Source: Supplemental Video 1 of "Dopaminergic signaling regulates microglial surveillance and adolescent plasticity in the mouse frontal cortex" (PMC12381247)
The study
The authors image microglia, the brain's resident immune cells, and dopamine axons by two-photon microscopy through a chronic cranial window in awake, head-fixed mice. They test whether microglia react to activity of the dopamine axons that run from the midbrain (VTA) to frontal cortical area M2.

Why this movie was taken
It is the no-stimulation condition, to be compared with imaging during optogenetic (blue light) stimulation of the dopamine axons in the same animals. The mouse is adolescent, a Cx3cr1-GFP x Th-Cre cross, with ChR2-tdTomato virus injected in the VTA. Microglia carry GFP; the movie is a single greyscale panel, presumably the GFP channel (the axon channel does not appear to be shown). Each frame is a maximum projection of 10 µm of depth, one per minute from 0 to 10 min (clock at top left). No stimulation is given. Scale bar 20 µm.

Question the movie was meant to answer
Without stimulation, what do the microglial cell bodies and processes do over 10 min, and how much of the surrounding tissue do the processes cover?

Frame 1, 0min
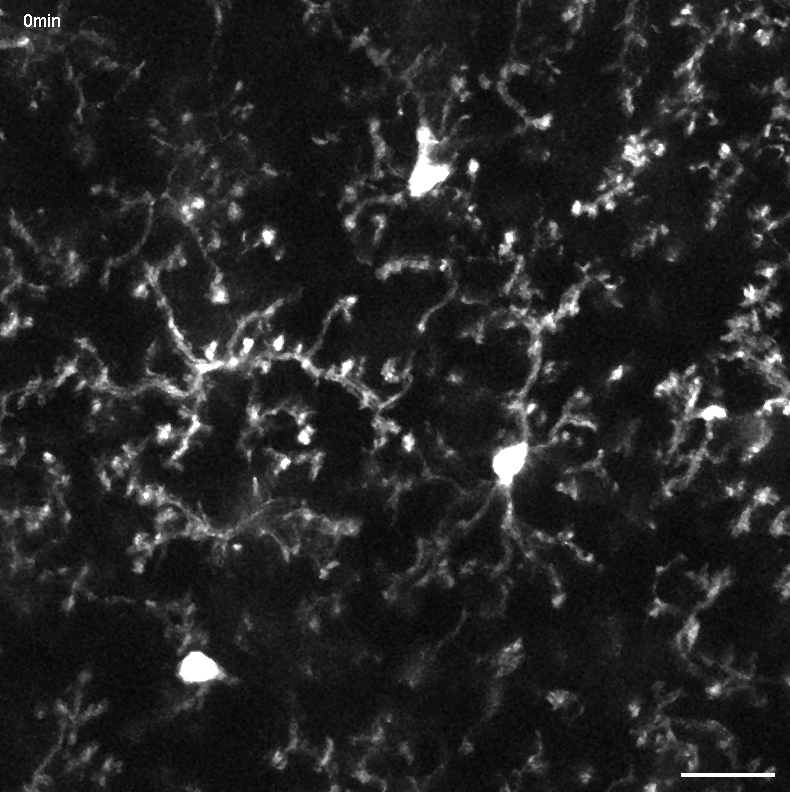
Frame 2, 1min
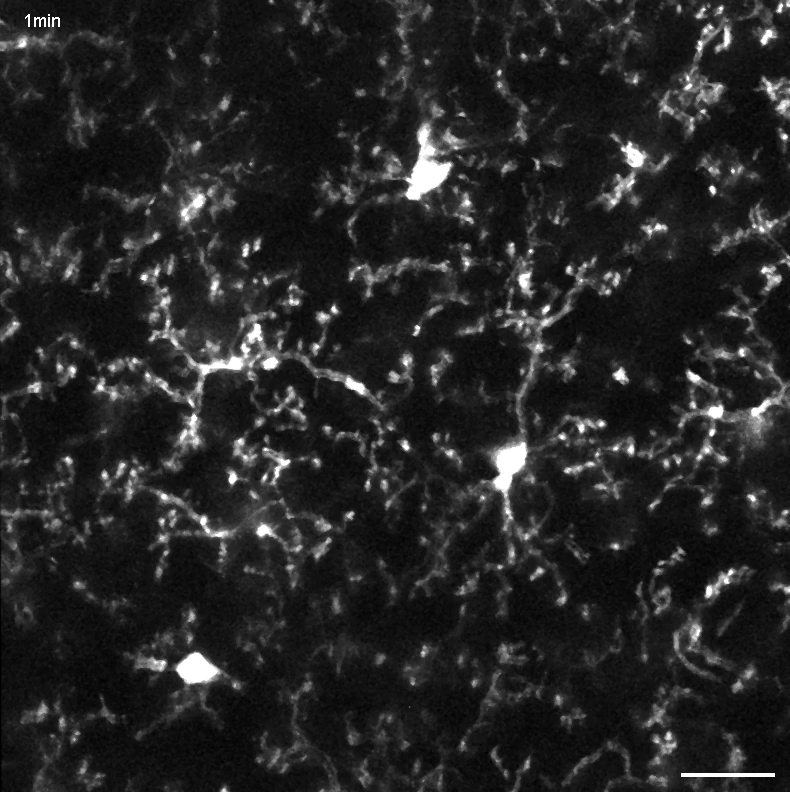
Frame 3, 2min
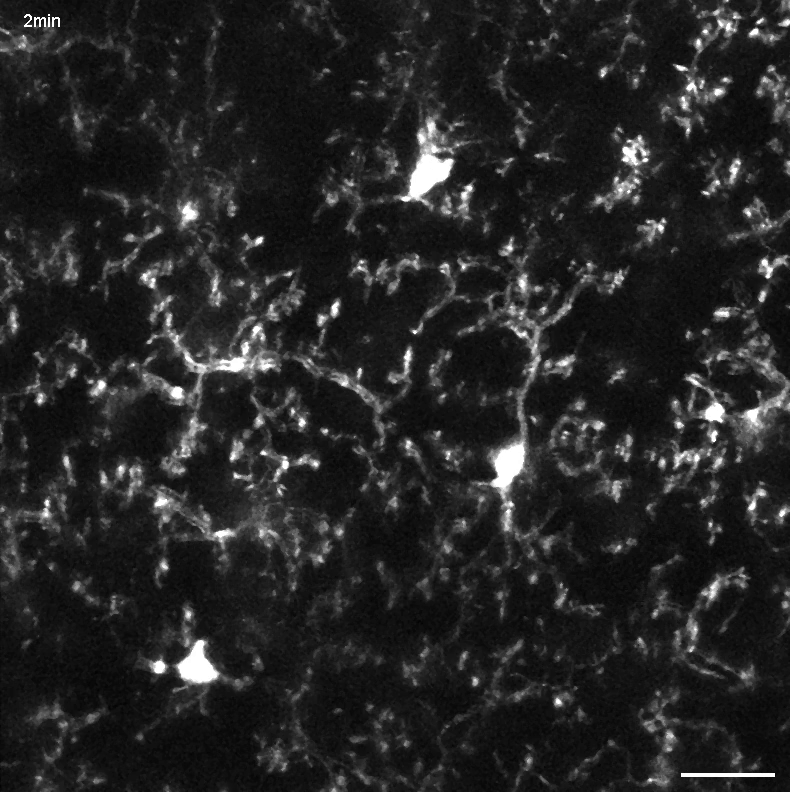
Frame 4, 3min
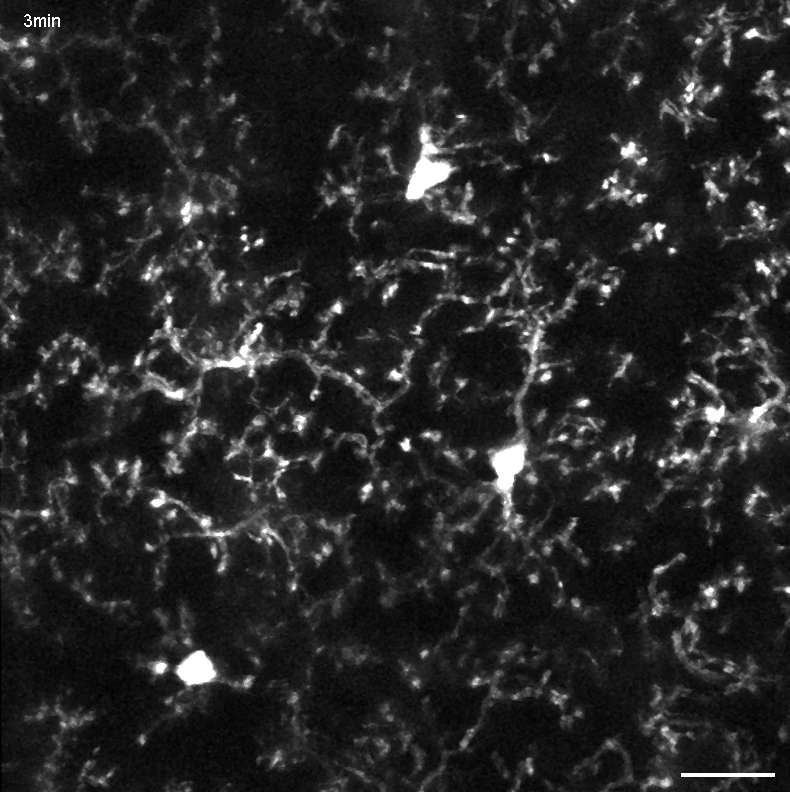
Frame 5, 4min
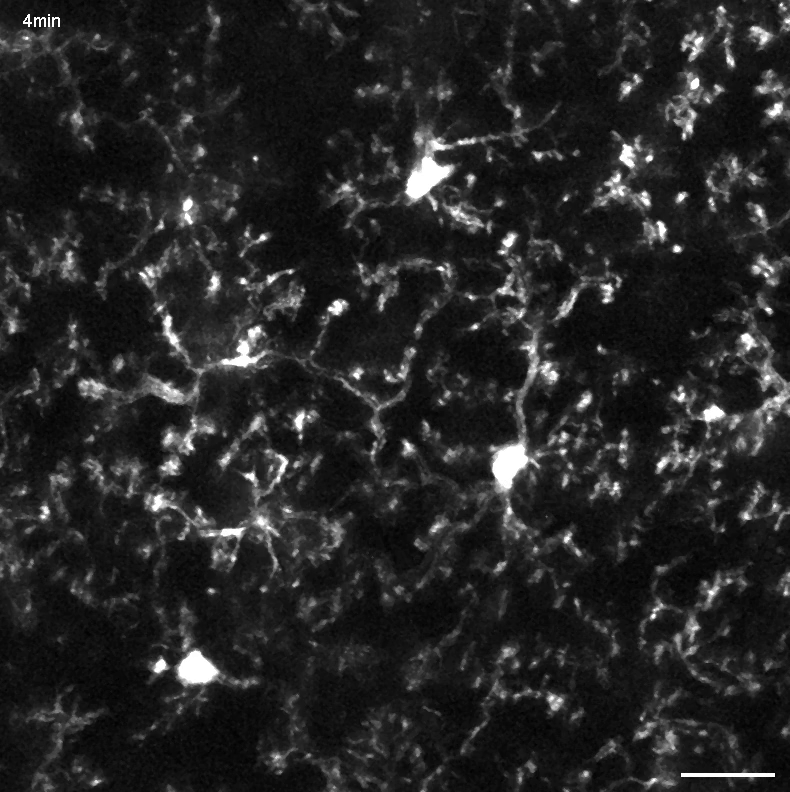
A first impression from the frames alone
Two images occur twice: 0 min repeats 9 min and 5 min repeats 10 min. Each pair matches in every twig and in the background grain, apart from a sub-micrometre displacement. Living arbors and detector noise cannot recur like that. The shared images fit well after 8 min and poorly beside 1, 4 and 6 min, so the early copies are probably the misplaced ones. This is not biology, but it decides what the baseline means. It creates false bursts of turnover at 0-1, 4-5 and 5-6 min, and it could bias any motility or coverage value in a comparison with stimulation. The cause is unknown; a registration or assembly step is a guess.

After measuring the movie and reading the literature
Two images appear twice in the baseline movie
In the no-stimulation movie the pictures labelled 0 and 5 minutes are the same recordings as those labelled 9 and 10 minutes, so only nine of its eleven frames are distinct and the jumps at 0-1 and 4-6 minutes cannot be trusted as cell movement.

What could not be tested comes first: without raw stacks and source data, neither the cause nor the effect on the published statistics can be decided.

The movie is meant to show how unstimulated microglia sweep the tissue over ten minutes. Nine of its eleven frames are distinct. The image labelled 0 min is the one labelled 9 min, and that labelled 5 min is the one labelled 10 min. After alignment they correlate at 0.99 and 1.00, and the grain in dark tissue, which should be independent at every exposure, at 0.60 and 0.64. The other 53 of 55 pairs reach at most 0.02 in grain. Artificial copies that were shifted, resampled and compressed look alike. Living processes cannot do this.

The early labels are very probably the wrong ones. Arbors drift apart steadily with time. Putting the shared images at 9 and 10 min restores that decay (rank correlation 0.86); putting them at 0 and 5 min destroys it (0.14). The same test placed the late frames correctly in 4 of 4 clean one-minute movies. The true 0 and 5 min images are thus probably absent. The copies lie 3.75 and 1.71 pixels apart although neighbouring frames are aligned within 0.65 pixel, which suggests copying before the last registration. That is inference.

Consequences: apparent turnover is 44-49% at 0-1, 4-5 and 5-6 min, against 23-34% at the other seven steps; these three bursts come from the misplaced images. Overlap between 0 and 10 min is 0.59, where four clean one-minute movies give 0.36-0.40, so start and end look falsely alike. Single-frame coverage hardly changes (16.4-17.6%). For cumulative coverage two errors oppose each other. Losing two time points should cost roughly 2 points, judging from four clean movies (2.1-2.5), but drift between frames in this movie adds about 1.4 points as shown. The net bias in this movie is small and its sign is not established, and it depends on the registration the authors used. My earlier statement that it works against the paper's claim is withdrawn.

None of five other movies, including the stimulated partner, has repeats; thirteen were not opened. The paper does not mention it in the text, Fig. 2, Fig. 8, Supplementary Fig. 5 or the supplements. Fig. 2b No Stim is this field, so this animal may be one of the eleven in Fig. 2c; that is inferred. A shift of one or two points in one animal would be small beside the plotted group difference, about 0.38 against 0.31 (read from Fig. 2c). The nearest opened comparison is a correction for a duplicated blot segment (PMC12316840). The first reader was right about the repeats, their placement and the false bursts. This is a data-assembly artefact, with no biology in it.

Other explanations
1) Real recurrence of arbor shape: <1%; independent grain does not recur (true neighbours about 0). 2) Codec carry-over: <1%; adjacent frames share no grain, copies are 5 and 9 frames apart. 3) Fixed-pattern noise: <1%; it would correlate in all 55 pairs. 4) Early copies correct, late ones misplaced: about 3%; contradicted by the ordering test and its 4 controls. 5) Slip confined to the exported movie: about 60%, not excluded; movie projections are 10 um, the analysis method states 20-30 um. 6) Copies also in the analysed series of this animal: about 40%, not excluded; Fig. 2b No Stim shows the same field.

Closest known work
PMC12381247 (source, opened): same movie and field; repeats not mentioned. PMC12316840 (opened): a correction for a small duplicated segment in a blot figure, absent from the original data and without effect on the conclusion; same kind of assembly error, but a blot rather than a movie. PMC13558592 (abstract only): general detection of duplicated video frames. PMC6513965, PMC10746140 (abstracts only): baseline microglial surveillance; no bearing on repeats. PMC10979918 (preprint): could not be opened. Two searches found no correction to the source paper. What is left as new is only that this particular file has the fault, a data-quality note rather than biology.

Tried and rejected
My first draft said coverage is biased downward by about 2 points; narrowed. With all frames re-aligned, dropping frames 0 and 5 costs 0.28-0.34 points here against 2.1-2.5 in four clean movies. But in the movie as shown it costs 1.3-1.4, because displaced copies count as new area, and total coverage is 1.4-1.5 points higher than after re-alignment; in the four clean movies re-alignment changes it by at most 0.1. The coverage block of a check had a shift-sign error and is discarded; a check replaces it. The repeats are not the sole cheapest pair to drop: (0,5) ranks 4th of 55 aligned, 7th-9th as shown; in this movie (0,9), (5,10) and mixed removals cannot be told apart from it (inference). Tested whether the frame interval is longer than 1 min: lag-1 overlap without the early copies is 0.55, below 0.59-0.64 in four 1-min movies but above 0.42 in the 10-min one; slightly fast, unexplained, not decisive.

